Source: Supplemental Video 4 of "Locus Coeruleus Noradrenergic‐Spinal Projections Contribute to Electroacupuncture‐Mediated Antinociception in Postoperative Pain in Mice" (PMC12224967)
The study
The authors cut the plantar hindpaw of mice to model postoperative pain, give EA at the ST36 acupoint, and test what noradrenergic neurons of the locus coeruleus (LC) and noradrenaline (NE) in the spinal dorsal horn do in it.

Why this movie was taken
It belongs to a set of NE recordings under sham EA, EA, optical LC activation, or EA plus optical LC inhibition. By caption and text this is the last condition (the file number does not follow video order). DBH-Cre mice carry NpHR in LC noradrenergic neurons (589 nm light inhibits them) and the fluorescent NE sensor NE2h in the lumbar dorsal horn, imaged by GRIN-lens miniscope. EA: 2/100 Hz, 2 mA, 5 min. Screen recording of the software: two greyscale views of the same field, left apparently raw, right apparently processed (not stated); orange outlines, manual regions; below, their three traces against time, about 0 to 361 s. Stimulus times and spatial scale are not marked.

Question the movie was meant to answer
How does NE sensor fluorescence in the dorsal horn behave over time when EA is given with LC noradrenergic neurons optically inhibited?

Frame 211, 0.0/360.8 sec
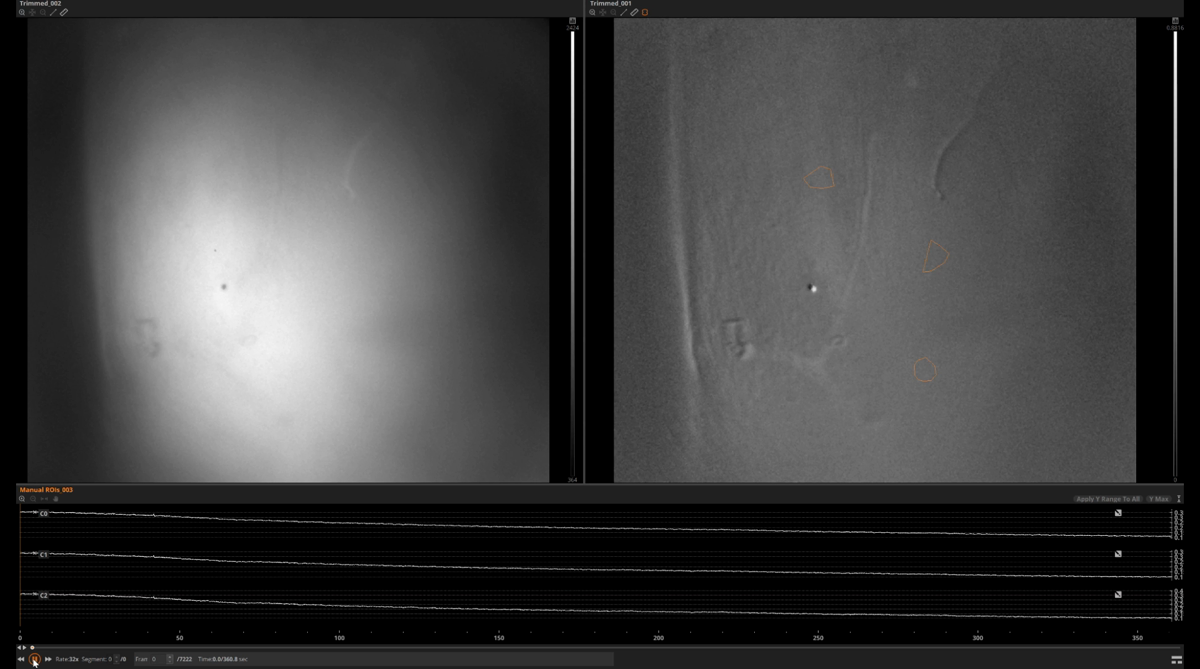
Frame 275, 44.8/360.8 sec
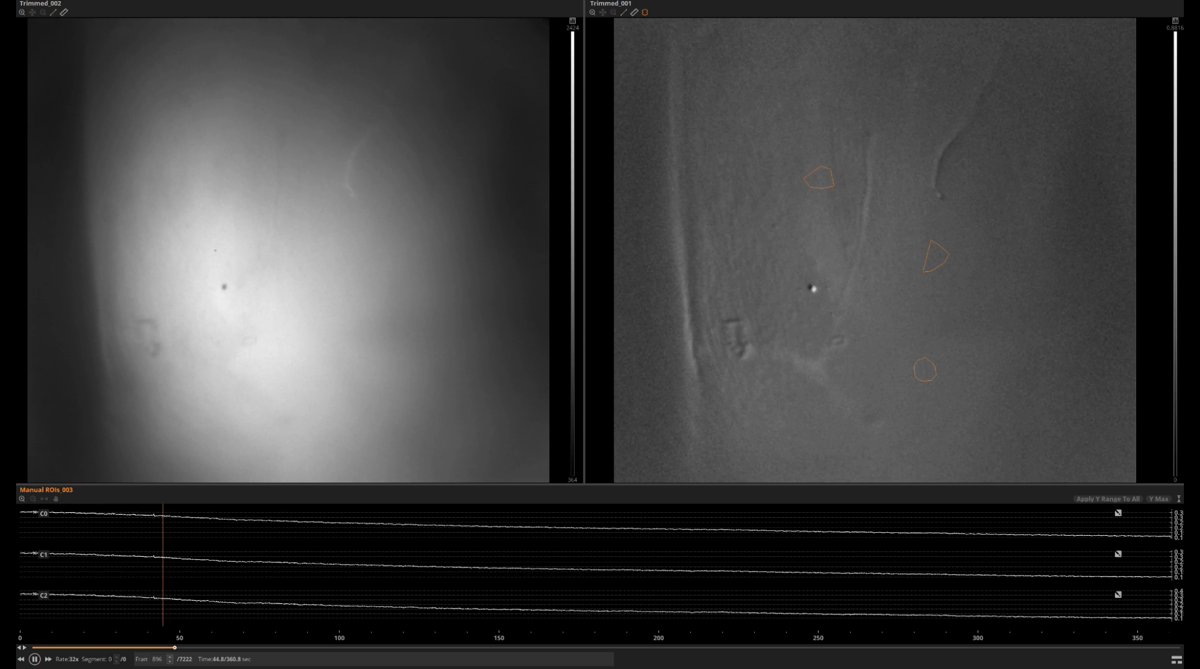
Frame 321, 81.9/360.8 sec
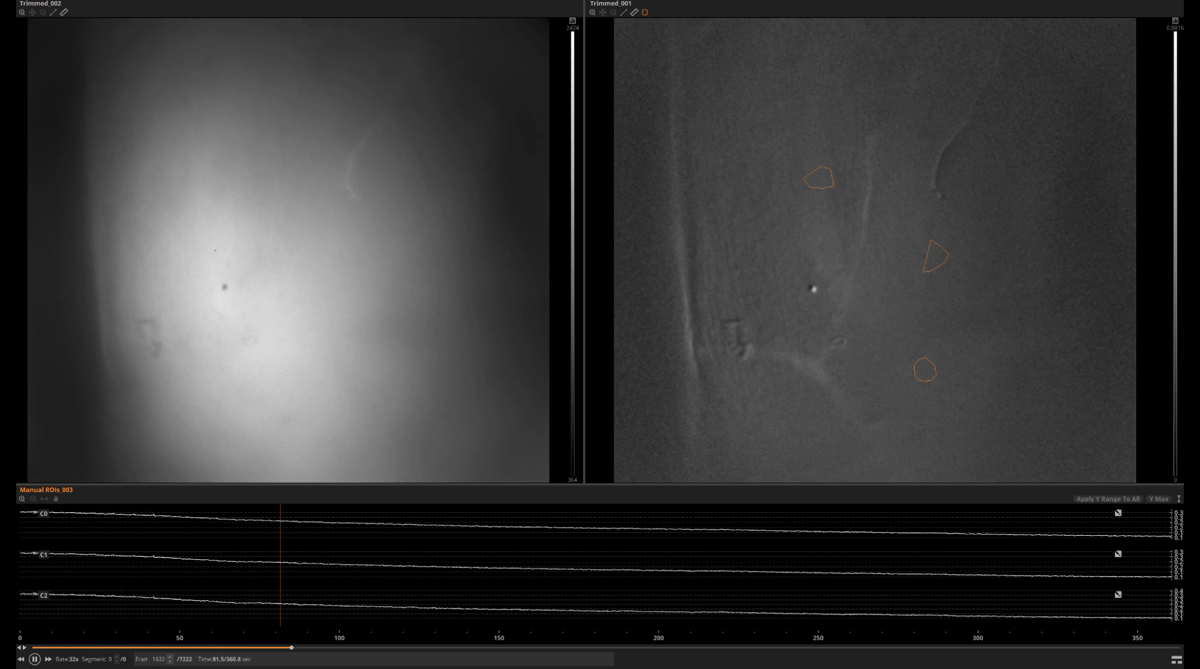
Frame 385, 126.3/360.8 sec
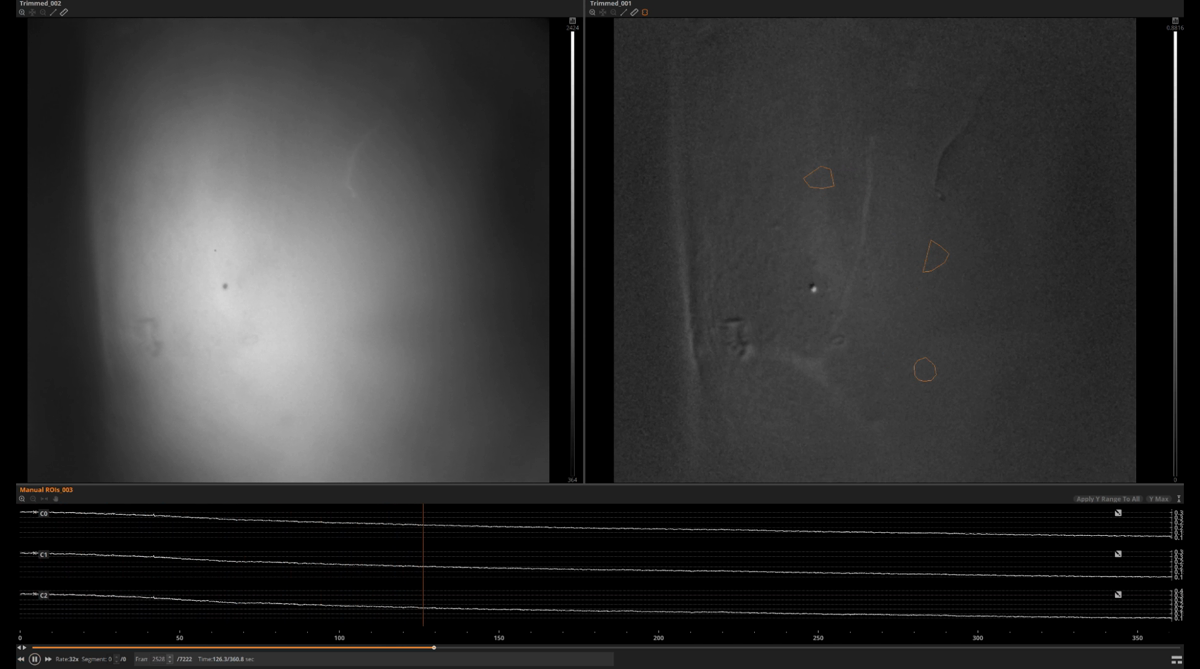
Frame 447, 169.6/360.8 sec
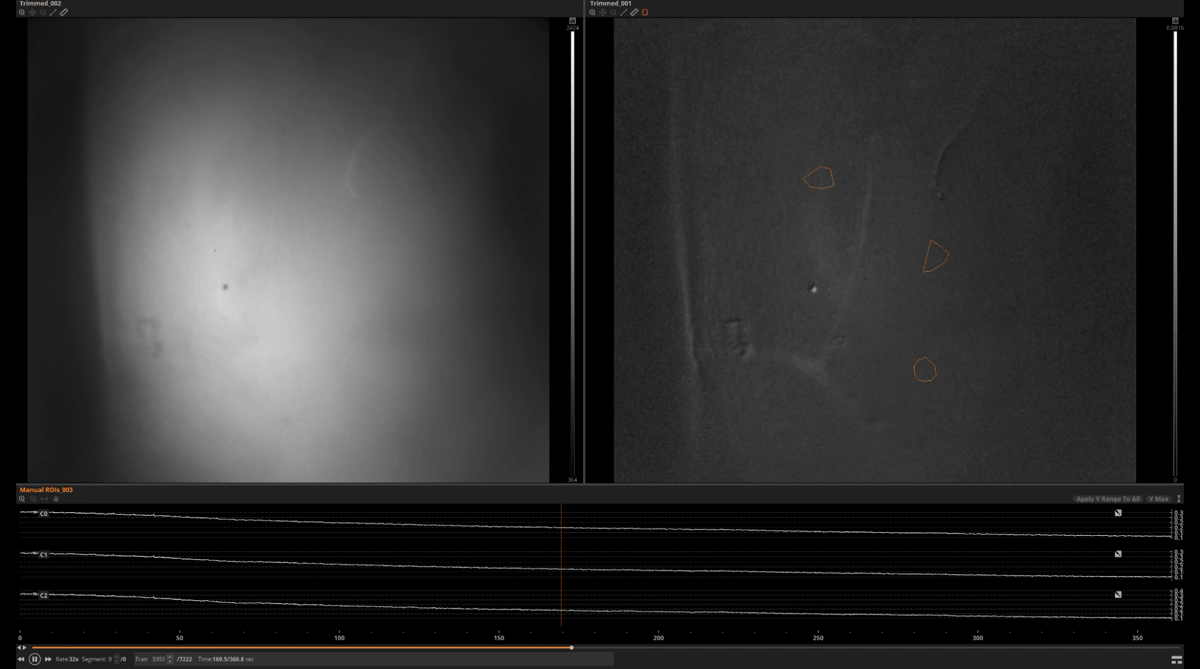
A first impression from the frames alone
Sensor signal falls in stages: a brief synchronous tick, a steep drop, then a near-pause. Seen: the three traces start gently, show a sub-second tick near 42 s, fall steeply until about 65 s and nearly pause around 67-77 s before resuming more slowly. Known: bleaching under constant light should be fastest at the start. Inference: something changed near 40 s. Candidates are EA or light onset with a fall in tonic NE, a twitch that shifted focus, or hyperaemia, in which more haemoglobin absorbs excitation and emission light and dims the whole field without any NE change. Hyperaemia is not considered in the notes, and somatic stimulation could evoke it within seconds. Stimulus times are not marked, so these cannot be separated.

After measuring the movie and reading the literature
Sensor dimming speeds up before the marked treatment
In this one recording the glow of a noradrenaline sensor in a mouse spinal cord dims across the whole picture in uneven stages, and the dimming speeds up before the time at which the paper's graph appears to place the treatment, so the early part cannot simply be read as the treatment lowering noradrenaline.

What cannot be settled comes first: no stimulus log, light-only control, sensor-dead control or reference channel is available, and this condition has one movie. The cause is therefore inferred.

The staged fall is seen. In 3 of 3 traces the signal falls gently, speeds up from about 20 s, is steepest at 43-65 s, and then slackens at 67-77 s, nearly to zero in 2 of 3. The raw view shows the steep phase and slackening too, while interface pixels stay constant. A tick at 41.7 s is present in 3 of 3 traces, though in one it only ties with another fast residual. The pause is not special, because similar flat stretches return later.

The first reader proposed that something changed near 40 s. The paper's graph runs from -60 to 300 s, matching the clip, which puts onset near 60 s (inferred). By then 27-32% of the fall has already happened. If that alignment holds, neither stimulus-evoked hyperaemia nor LC inhibition can explain the acceleration. The tick need not mark a stimulus: sham, without current, has two similar events.

The comparison with the other NE movies cuts both ways. The staged fall is in 0 of 3. Their fields changed by at most 0.8% before the inferred onset, against 5.8% here. So this recording was already different before treatment. But sham lost only 4.3% overall, which speaks against ordinary bleaching as the whole answer, and the end directions (down here, up with ChR2) fit the paper's account.

Every block dims, nearly in proportion to brightness. That does not prove an optical cause, since the late ChR2 rise is also close to proportional, and darker blocks here lose a larger fraction. Vessel-shaped change appears in the EA and ChR2 maps but not here, weakly against blood absorption because few vessels are visible. One edge gained 6-7% contrast and features moved by less than a pixel around the steep phase, so a small focus or position change is not excluded.

I favour a recording-specific baseline or optical drift (0.55), then real NE loss (0.2), haemoglobin (0.12) and focus (0.1). Such contamination is known for GRAB sensors (PMC12119086). What remains is a caution: the paper reads the fall as NE pushed below baseline, yet its own mean curve bends down before zero.

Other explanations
1) Real fall of tonic NE from LC inhibition (about 0.2 as main cause). FOR: only the NpHR recording falls this much (1 of 4 movies); the late part follows onset. AGAINST: starts and accelerates before inferred onset, and slackens just after it. Rescued if light began near 20-40 s.
2) Haemoglobin increase (about 0.12, of which evoked by EA about 0.04). FOR: haemodynamic occlusion mimics GRAB signals (PMC12119086). AGAINST: precedes inferred onset. The change map, which does show vessel-shaped patterns in the EA and ChR2 movies, shows none in this field at 38-69 s. Limits: few vessels are visible here, codec banding is present, and the numerical darkness score itself missed the EA vessels (r -0.05), so only the visual map serves as positive control.
3) Focus shift or twitch (about 0.1 for the steep phase). FOR: a 6-7% contrast rise at the edge and sub-pixel shifts overlap 43-80 s. AGAINST: other features do not change contrast consistently; slope was already rising from 20 s in the traces. For the tick itself a movement or electrical glitch is likeliest, as sham has ticks without current, but untested.
4) Screen or codec scaling (below 0.03): interface constant.

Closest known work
Nearest opened: PMC12119086 (passages). Same: GRAB sensors including GRAB-NE1m change fluorescence without transmitter change, through blood absorption. Differs: mouse cortex, behaviour-linked events; no spinal cord or EA. Nothing is left as a new principle; only the caution about this recording's pre-onset fall.
PMC11957252 (passages): bleaching, movement and blood distort sensor baselines; reference signal advised; photometry.
PMC11079446 (passages): spinal/brain miniscope tools, notes photobleaching; no staged decline in passages read.
PMC12224967 (source, opened): same data, plots the pre-zero fall, reads the whole fall as reduced NE.
PMC9145151: abstract only; LC-spinal activation in neuropathic pain.

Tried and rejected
First tracker lost about a third of columns; replaced. First registration script failed. Two interface controls overlapped the picture and seemed to fall; clean rows are flat. Numerical vessel score failed its positive control in the EA movie and is not used as evidence; the maps are. Claim that field-wide proportionality proves an optical cause was dropped, since ChR2 shows it too. Claim that no focus change occurred was narrowed. ChR2 trace C2 not digitised (off its panel). Times in the other movies were interpolated linearly from two clock readings. Figure 4H was read by eye. Display range was illegible. Searches found no spinal NE-sensor precedent other than the source.

